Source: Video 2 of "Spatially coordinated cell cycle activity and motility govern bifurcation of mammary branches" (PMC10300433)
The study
The authors culture mouse mammary buds (from E13.5 embryos) with their surrounding mesenchyme, and use live imaging to ask how cell cycle activity and cell movement relate to branch elongation and the formation of new branch points.

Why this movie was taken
It follows one terminal branch after 5-6 days of culture. Genotype K14-Cre;R26R-Fucci2a-flox/wt, so only epithelial cells carry the nuclear Fucci2a reporter: cyan = M/G2/S, magenta = G1/G0; the signal is temporarily lost during mitosis. No drug treatment. Confocal 3D stacks every 20 min for 18 h; printed clock h:min, scale bar 30 µm. Single panel; the same time-lapse is shown three times in succession: maximum intensity projection, a slice through the middle of the branch, then the projection with automatically detected nuclei circled (yellow, 'Spots'). The clock should restart each time. The thin outline is probably the epithelial surface rendering; the dense magenta cluster at lower right is probably the gland origin, used for drift correction.

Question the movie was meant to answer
How does the shape of the branch tip change over time, and how are cells in the two cell cycle states distributed across the branch as it does?

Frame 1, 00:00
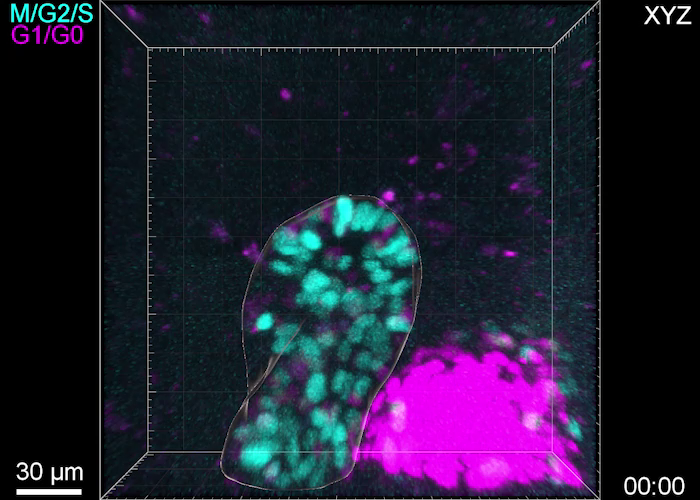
This is a terminal branch of an embryonic mammary gland: a solid, multilayered cord of epithelial cells growing into mesenchyme, which is present here but unlabelled. Mesenchymal signals such as FGFs are known from other work to support epithelial proliferation and branching. A branch could lengthen or split through local division, through cell rearrangement and migration, or both. Fucci2a tests this by reporting each epithelial nucleus as S/G2/M or G1/G0, so cycling can be mapped against tip shape as the branch grows.

At the start the branch has one broad, rounded tip, roughly 80 µm across, above a somewhat narrower stalk, with no cleft to mark a new branch point. Most visible nuclei are in S/G2/M, and they extend from the tip well down the stalk, so cycling is not confined to the tip. Dimmer G1/G0 nuclei are interspersed, though the projection superimposes depths and may hide some of them. Several nuclei at the tip margin are elongated roughly perpendicular to the surface, suggesting a columnar basal layer around a less ordered interior. The neighbouring dense mass, probably the gland origin, is overwhelmingly G1/G0, so cells there are mostly paused or between cycles while this branch is actively proliferating.

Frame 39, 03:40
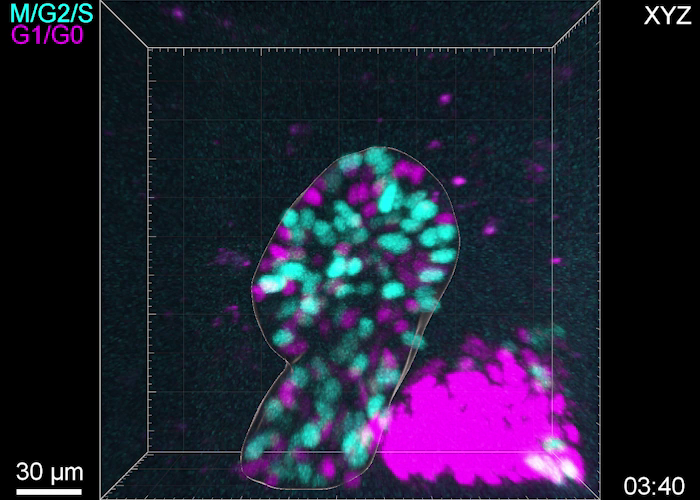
The branch is elongating and its tip is swelling into a more distinct bulb, but it has not started to split. The tip front has advanced about 20 µm, a mean of roughly 6 µm/h, with the fastest hour at the start. The bulb has broadened by about 15 µm while the stalk behind it stays close to 50 µm wide, and one flank now indents more deeply where the two meet. The leading edge stays smoothly convex, so this looks like a neck rather than a new branch point.

Meanwhile the tip has become a clearer mixture of cycle states. G1/G0 nuclei appear first just beneath the leading edge and along one flank, and are then scattered throughout, including the margin. Many are probably daughters of the S/G2/M cells seen earlier, although individual divisions cannot be followed here; reporter build-up or movement between depths could contribute. A few nuclei carrying both signals may be entering S phase, or may simply overlap. Elongation therefore continues without a uniformly S/G2/M tip. Nuclei also appear to change neighbours between frames, which would fit cell rearrangement, although overlapping depths make this uncertain.

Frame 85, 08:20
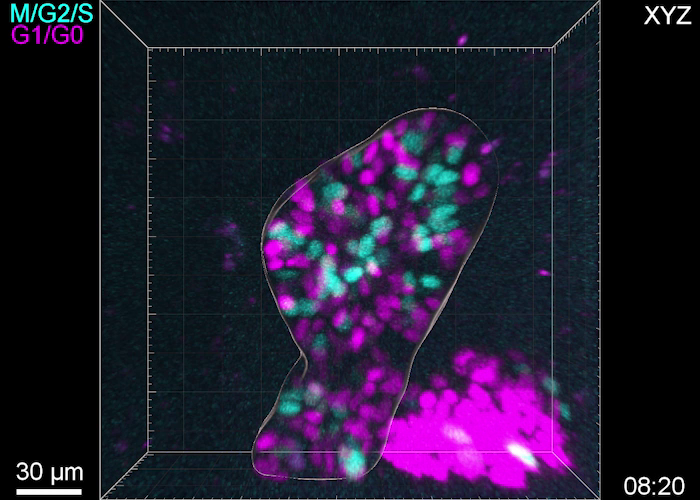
The tip is changing from a symmetrical bulb into a broader, lopsided one, possibly the first sign of a new branch point. One corner has pushed forward and sideways, while the opposite flank remains as a shoulder. The front between them flattens from about 06:40 and is faintly concave by 08:20. There is no real cleft yet, so one-sided growth or turning of the tip remains possible. The neck persists and narrows by several micrometres.

Meanwhile, the balance shifts toward G1/G0. The stalk and neck lose most of their bright S/G2/M nuclei, largely between 04:00 and 06:40, leaving a few faint ones, so the broad cycling seen at the start has become concentrated in the tip. Even there, S/G2/M nuclei now lie in patches through the interior and advancing side, among many G1/G0 nuclei at the shoulder. The flattened middle of the front has become almost entirely G1/G0 by about 08:00. The more numerous, smaller nuclei suggest that many cells divided and their daughters entered G1, though fading of the S/G2/M reporter could exaggerate the shift. The tip reshapes as S/G2/M cells decline, so rearrangement probably contributes.

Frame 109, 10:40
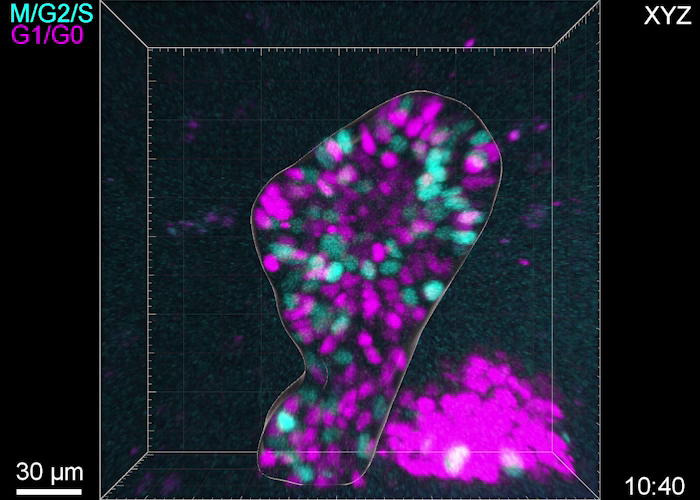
The tip is developing two unequal corners, which strengthens the case for an early branch point, although no deep cleft has formed. The leading corner has advanced about 8 µm, slower than the early rate, while the opposite shoulder has pushed outward and forward into a blunter corner. The front between them remains only shallowly concave. The neck narrows slightly and its notch persists, so the bulb and stalk stay distinct.

S/G2/M cells remain clustered along the leading corner's outer flank, with a looser, dimming patch toward the shoulder side. Between them, by 10:00, the tip's centre holds mostly faint G1/G0 nuclei, perhaps newly in G1 or simply deeper. The shoulder's edge is packed with bright G1/G0 nuclei yet moves outward, so local S/G2/M enrichment does not simply predict where the surface advances; cell movement into this corner is a plausible contributor. Several S/G2/M or dual-signal nuclei now line the front between the corners, possibly cells re-entering S phase, so cycling has not shut down there.

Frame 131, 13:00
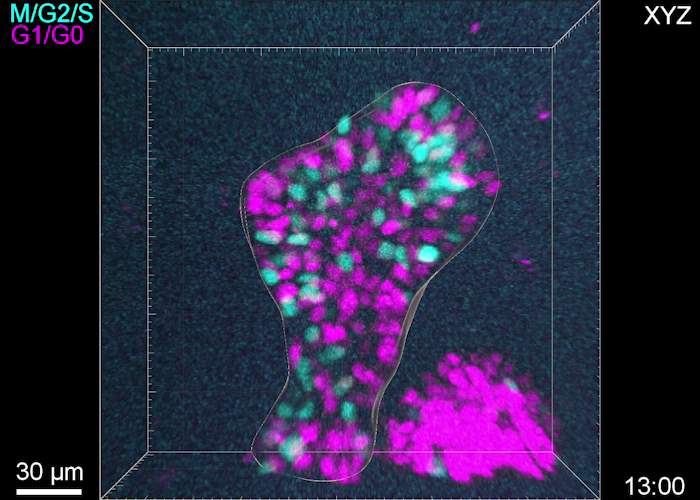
The branch is resolving into two unequal lobes, so a new branch point now looks more likely. The front between the corners has become more clearly concave, though still without a deep cleft. The leading corner has advanced only about 4 µm, while the shoulder has moved outward and farther forward. Behind them, the proximal bulb narrows and the leading lobe's outer flank gains an indentation, so the former neck becomes part of a longer stalk. Narrowing behind while the lobes separate suggests that cells are redistributing forward and sideways, although flows cannot be measured here.

S/G2/M nuclei stay concentrated inside the leading lobe. A looser group lies behind the shoulder's G1/G0-rich edge, with a few in the stalk. The tip's centre now shows more distinct G1/G0 nuclei, consistent with reporter accumulating as cells progress through G1, though rising background complicates brightness comparisons. The shoulder's continued advance with a largely G1/G0 edge again argues against local cycling alone setting tip shape.

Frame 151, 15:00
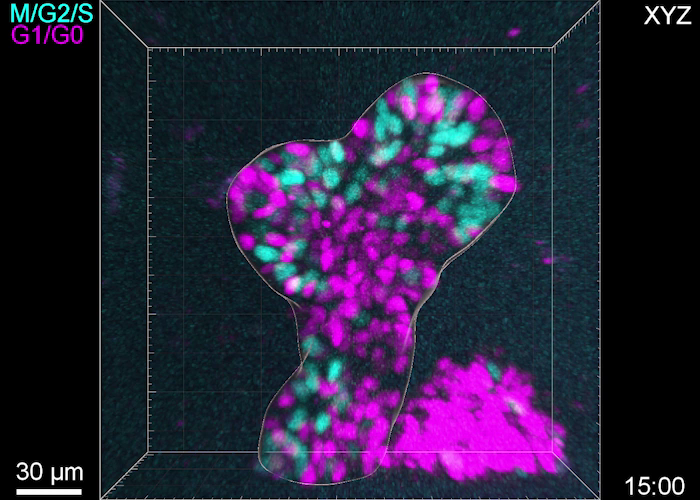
The tip has now bifurcated: a distinct cleft separates two rounded lobes, confirming the new branch point. The front between the corners sinks about 6 µm, mostly before 14:20, and then nearly holds while the lobes bulge roughly 10 µm outward on either side. The cleft therefore forms by inward movement of its floor combined with lateral outgrowth. Local contraction, rearrangement or restraint by mesenchyme or matrix could hold or draw the floor in, but none is labelled.

S/G2/M nuclei form a broad arc through both lobes and past the cleft, while the core behind it and the neck become almost uniformly G1/G0. The core was already mostly G1/G0 and loses nearly all its remaining S/G2/M cells by 15:00. The shoulder, earlier G1/G0-rich at its edge, has more S/G2/M nuclei along its front and flank, so cells there have probably re-entered the cycle; a drop in background exaggerates the contrast. S/G2/M nuclei also become more common beside the sinking floor, making up about half or more of the labelled area there. The cleft margin is therefore not a non-cycling zone as it forms. Loss of cycling is concentrated in the tissue behind it, and since that loss began before the front sank, it could help set up the branch point, though timing alone does not show cause.

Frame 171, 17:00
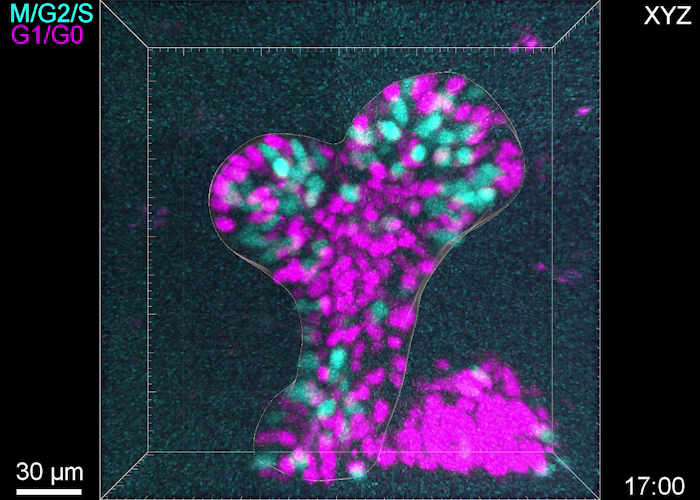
The two daughter tips are separating mainly by growing sideways, so the bifurcation holds. The former shoulder lobe extends about 8 µm outward and rounds into a true tip. The leading lobe widens by about 4 µm but barely advances, so forward elongation has nearly paused. The cleft floor retreats only 2-3 µm, so during this period the lobes grow out around a nearly static site. The lobes' proximal flanks smooth into a Y-shaped junction with the stalk.

The S/G2/M arc is breaking into two clusters, one inside each lobe, while G1/G0 nuclei occupy the junction almost exclusively and reach up toward the cleft. S/G2/M and dual-signal nuclei still flank the cleft about as often as they fill the lobes, so the depletion of cycling cells lies behind the cleft rather than at its margin. Many G1/G0 nuclei also line the outer rims, including the expanding one, so cells probably move or rearrange into these edges while division in the lobes supplies more cells.

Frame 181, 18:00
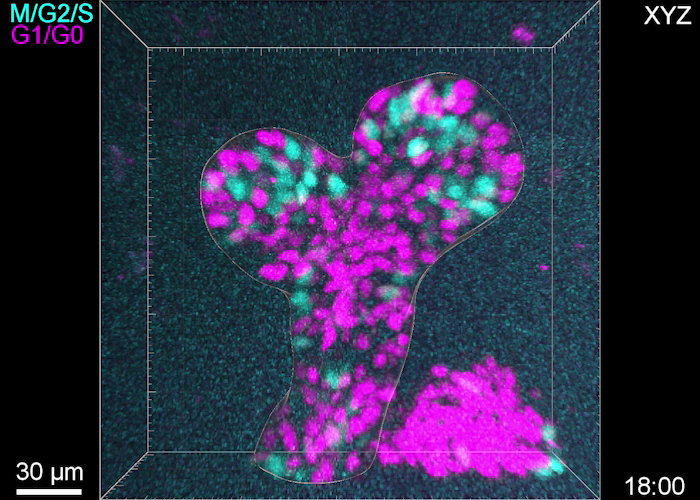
The branch point is consolidating, and the cleft now deepens by moving inward again after holding nearly still. Its floor steadily retreats about 6-8 µm toward the stalk in an hour and becomes narrower as the leading lobe's inner flank steepens. The smaller lobe extends about 4 µm outward and slightly forward, while the leading lobe's front and outer edge stay nearly still, so lobe outgrowth explains only part of the deepening. Local rearrangement, contraction or mesenchymal restraint might draw the floor inward, but none of these is measured here.

S/G2/M nuclei remain concentrated in the two tips, though more sparsely. In the leading lobe they lie in separate patches near the front and outer flank, with G1/G0 nuclei spreading between them. G1/G0 cells dominate the junction and upper stalk, and their share also rises beside the cleft. Even so, what appears to be the same S/G2/M nucleus persists below the cleft as the floor approaches it, so branch-point cells are mostly, but not uniformly, in G1/G0. The tips thus retain cycling cells while an already formed cleft deepens.

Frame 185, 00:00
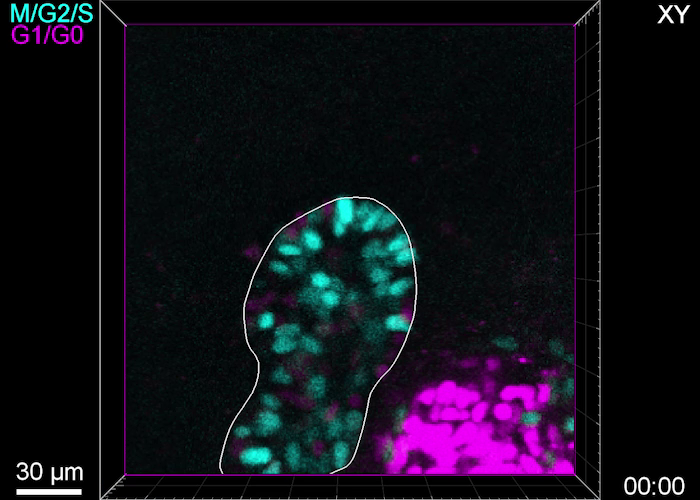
The branch has not reverted to a single tip. The time-lapse restarts at 00:00, now as one optical slice through its middle, before the cleft existed. With the overlying layers removed, S/G2/M nuclei still predominate at the tip margin, in the interior and down into the stalk, so the widespread early cycling was not an artefact of projecting depths together.

Several margin nuclei at the front and along one flank are elongated roughly perpendicular to the surface, while many interior nuclei are rounder. This supports a columnar basal layer around a less ordered core. S/G2/M nuclei in the core show that cycling is not restricted to basal cells. Dark gaps could be cytoplasm or nuclei with little reporter, so they do not demonstrate a lumen.

In this plane, G1/G0 nuclei in the branch are few and faint, whereas those in the probable gland origin are bright. Because this reporter accumulates during G1, branch cells may have entered G1 recently, while origin cells have probably stayed there longer. In mouse immune cells, strong Cdt1-reporter signal marks quiescent G0 and weak signal marks cycling G1 (PMC3774768).

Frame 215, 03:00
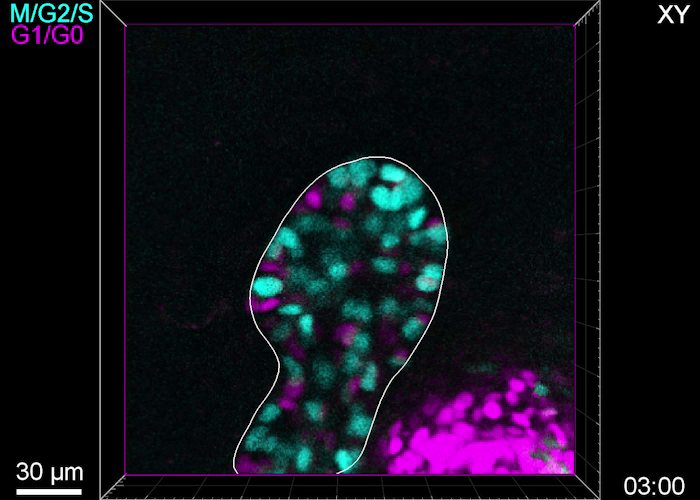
The tip is elongating by carrying its flank cells forward as well as adding cells at its front. The front advances about 18 µm and the bulb widens, while the neck notch barely moves. A nucleus in one flank, apparently the same one throughout, travels nearly as far as the front. Active migration or pushing by growth behind could both produce this, but proliferation confined to the leading edge would not.

S/G2/M nuclei still predominate at the margin, in the core and in the stalk. G1/G0 nuclei just beneath the front and along both flanks brighten gradually, consistent with reporter building up through G1. Seeing them in one slice shows that G1/G0 and S/G2/M cells really do intermingle in the outer layer, rather than overlapping in projection. The tracked nucleus carries both signals, which in a thin slice favours a G1-to-S transition over superimposed cells, though its prolonged mixed signal leaves this uncertain.

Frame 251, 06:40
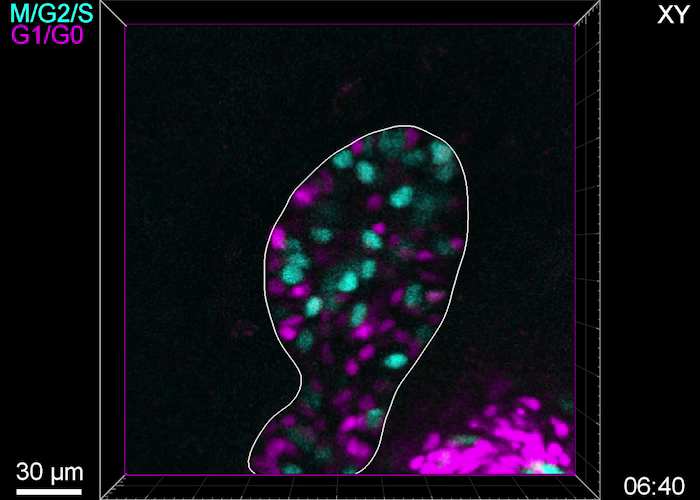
The branch keeps elongating while many of its cells move from S/G2/M into G1/G0. The front moves about 17 µm farther from the neck, at 4-5 µm/h, somewhat slower than before, although the bulb widens little. The neck narrows by about 8 µm, and the front-side flank opposite the gland origin flattens while the leading corner advances. Lengthening without matching widening suggests that rearrangement helps direct growth.

Along the origin-facing flank, a row of S/G2/M nuclei elongated perpendicular to the surface is present around 04:00 but largely gone by 06:00, with sparse G1/G0 nuclei there instead. The neck and stalk mostly switch between 04:40 and 06:40, though a few faint S/G2/M nuclei remain. Smaller, brighter G1/G0 nuclei suggest a wave of division followed by G1, though cells leaving the slice could contribute.

By 06:40, S/G2/M cells remain mainly in the bulb's interior and front. The remaining ones are only slightly dimmer than before, which argues against reporter fading alone, and seeing the shift in one slice shows that it is not merely a projection effect.

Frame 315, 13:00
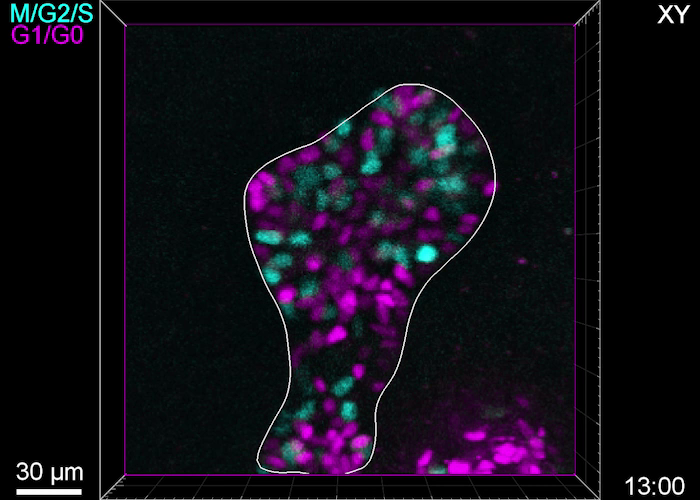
The tip is turning from elongation toward splitting: its front advances about 20 µm in over 6 h, near 3 µm/h and about half the rate of the first hours, while the bulb widens by a similar amount. The front between the leading corner and shoulder becomes shallowly concave from about 07:40, deepens to about 4 µm by 10:40, nearly straightens at 11:00-11:40, then dips again, so the early cleft is not yet stable. Meanwhile the sharp neck notch smooths out after 09:40 and the bulb's base narrows, adding tissue to the stalk.

A cluster of bright G1/G0 nuclei, apparently the same group from about 08:40, stays at the shoulder's edge as it moves outward and forward. These cells are probably migrating or being pushed, since they remain in G1/G0 throughout. In the core behind the front, S/G2/M nuclei give way to G1/G0 between about 08:40 and 11:20, well before any stable cleft, while S/G2/M nuclei return to the front itself. Along the leading lobe's origin-facing flank, S/G2/M nuclei reappear by 09:40, suggesting S-phase re-entry or inward movement of cycling cells. G1/G0 nuclei crowd the new bulb–stalk junction, yet S/G2/M nuclei return lower in the stalk, so its earlier G1/G0 shift was not lasting quiescence throughout.

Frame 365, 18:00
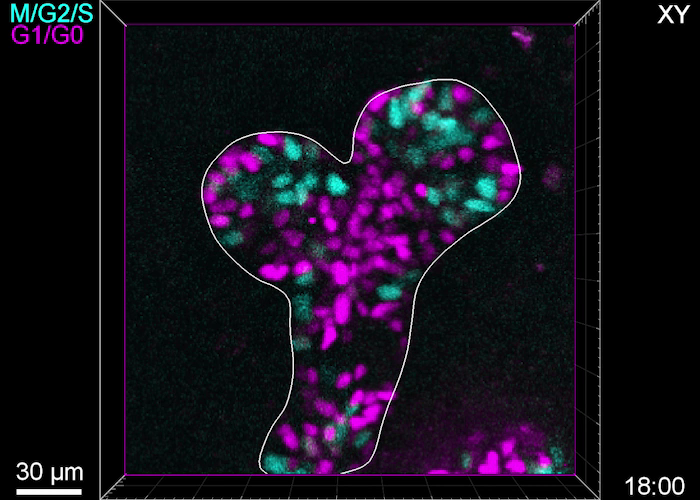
The tip bifurcates, and this slice shows that the cleft forms by lateral lobe growth plus two bouts of inward movement. The notch sharpens by 14:40 as the front between the lobes sinks about 6 µm. It then holds nearly still until about 17:00 and retreats roughly 8 µm more by 18:00. The leading lobe advances only about 2 µm while the smaller lobe spreads some 20 µm outward and about 12 µm forward. Local rearrangement, contraction or matrix restraint could pull the floor in, but none is labelled.

The core behind the front, already mostly G1/G0, loses nearly all its remaining S/G2/M cells by about 15:00, so G1/G0 nuclei fill a central column from the stalk toward the cleft. S/G2/M nuclei segregate into the two lobes, many just inside a G1/G0-rich rim, and also stay common on both sides of the notch until about 17:00. Their share beside the notch then falls by about half; one still lies beneath it at 18:00, by when G1/G0 nuclei line the leading lobe's inner flank. The core's loss of cycling therefore precedes the first sinking, whereas loss at the cleft margin accompanies the second. Neither timing shows which process drives the other.

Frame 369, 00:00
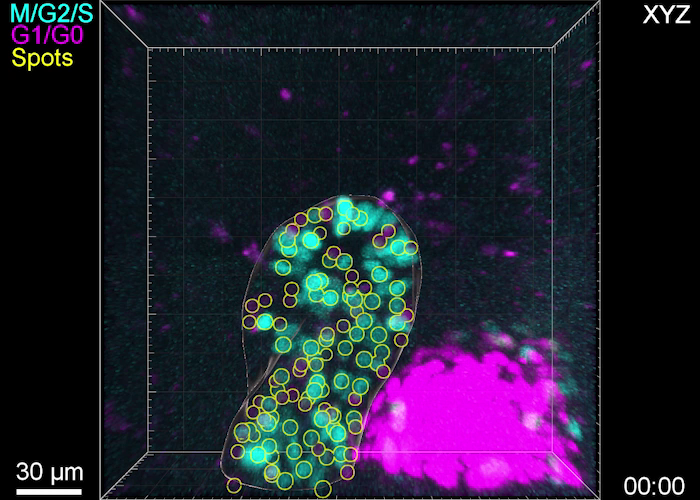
The branch has not fused back into one tip; the time-lapse restarts for its third showing, returning the tissue to its unsplit state with each detected nucleus circled. The detected nuclei confirm widespread early cycling: S/G2/M nuclei are a modest majority and occupy the tip margin, the core and the whole stalk, so growth does not begin from a proliferative zone confined to the tip.

The circles also pick out dozens of dim G1/G0 nuclei throughout the branch, approaching half of those detected, including a small group along the flank opposite the gland origin. Cycling is therefore widespread but far from universal. The weak signal of these cells still fits recent entry into G1, in contrast to the bright origin.

Some crowded S/G2/M signal at the front lacks circles, and mitotic cells lose reporter, so the detected nuclei probably undercount cycling cells, especially at the tip.

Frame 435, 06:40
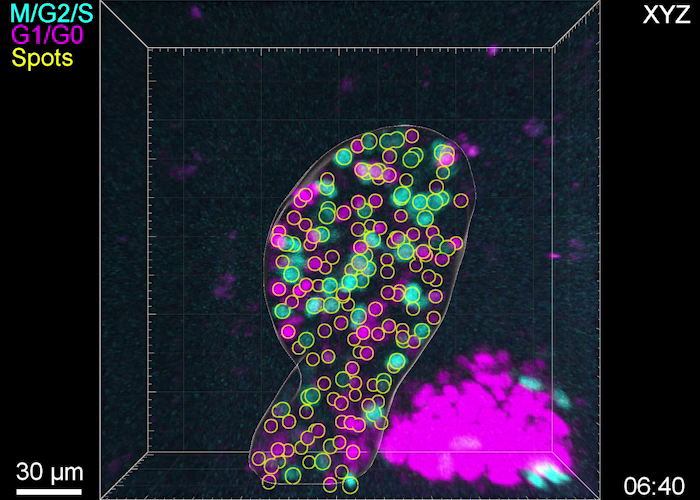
The branch is gaining cells while the cycle balance tips toward G1/G0. Detected nuclei clearly increase, by perhaps half by eye, and nearly all the gain is G1/G0. S/G2/M nuclei decline more modestly. That fits division, since one S/G2/M cell yields two G1 daughters, although newborn nuclei becoming bright enough to detect could inflate the gain.

The shift is gradual. S/G2/M nuclei still dominate at 01:00, the bulb is mixed by 04:20, and G1/G0 nuclei outnumber them almost everywhere by 06:40. The remaining S/G2/M cells are scattered through the bulb, and several faint ones persist in the stalk, so the switch there is incomplete.

Along the flank opposite the gland origin, G1/G0 nuclei are now among the branch's brightest, suggesting a longer stay in G1. Meanwhile the tip advances and the neck narrows by roughly 10 µm, so added cells are probably accommodated partly by rearrangement.

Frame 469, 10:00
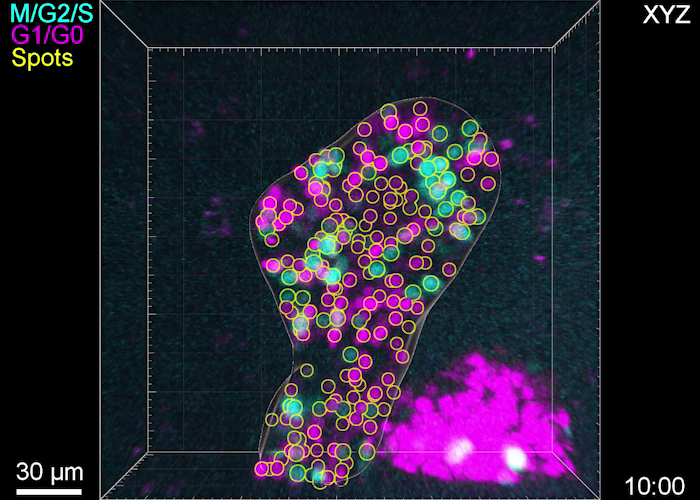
Cycling cells in the tip are sorting into two separate groups before any cleft exists. At 06:40, S/G2/M nuclei are scattered across the bulb. By 08:00 the flattening middle of the front has almost none. By 09:00 most lie either along the leading corner's outer flank or in the interior behind the shoulder, and by 10:00 the centre between them holds mainly dim G1/G0 nuclei. The sorting overlaps with the flattening of the front, so unequal cycling could help set up the branch point, though timing alone cannot prove it.

The centre changes partly because its S/G2/M nuclei thin out, roughly halving between 09:40 and 10:00, while G1/G0 nuclei there increase only gradually. Some of these are probably newborn daughters, but improved detection of faint nuclei could contribute.

Meanwhile the leading corner advances about 12 µm and the shoulder bulges outward about 6 µm. The shoulder's rim still consists largely of bright G1/G0 nuclei, with S/G2/M cells behind it, so division there may push these rim cells outward, or they may migrate.

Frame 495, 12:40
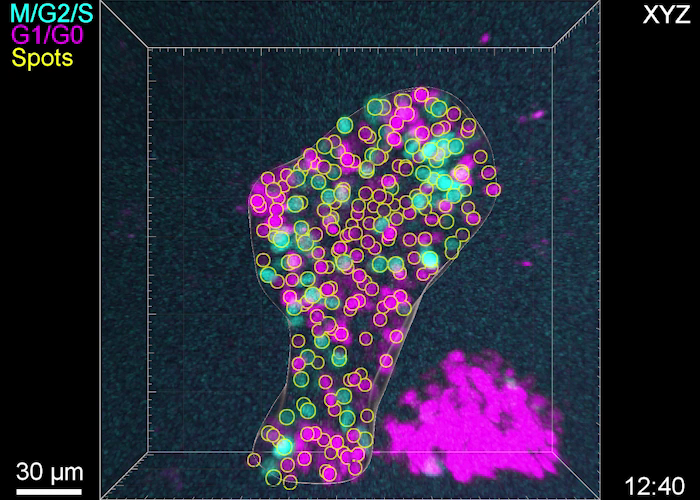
The branch is reshaping before it splits: the leading corner advances only about 5 µm, while the shoulder sharpens into a second corner and the front between them becomes slightly concave. Behind them the bulb's base narrows, lengthening the stalk. An S/G2/M nucleus on the origin-facing flank, apparently the same one, moves forward about 11 µm, mostly after 11:40, outpacing the front. Tissue is therefore flowing or being squeezed forward from the narrowing base, though the cause is not visible.

In the shoulder, S/G2/M nuclei shift from the interior to just behind the G1/G0-rich rim by 11:20, through movement or new S-phase entry. The leading lobe keeps its cluster. However, S/G2/M nuclei also occupy the front between the corners and reappear in the centre and neck, so the sorting I described at 10:00 is incomplete, and its role in starting the split less certain. Central G1/G0 nuclei remain dim, which suggests depth or turnover as much as recent birth.

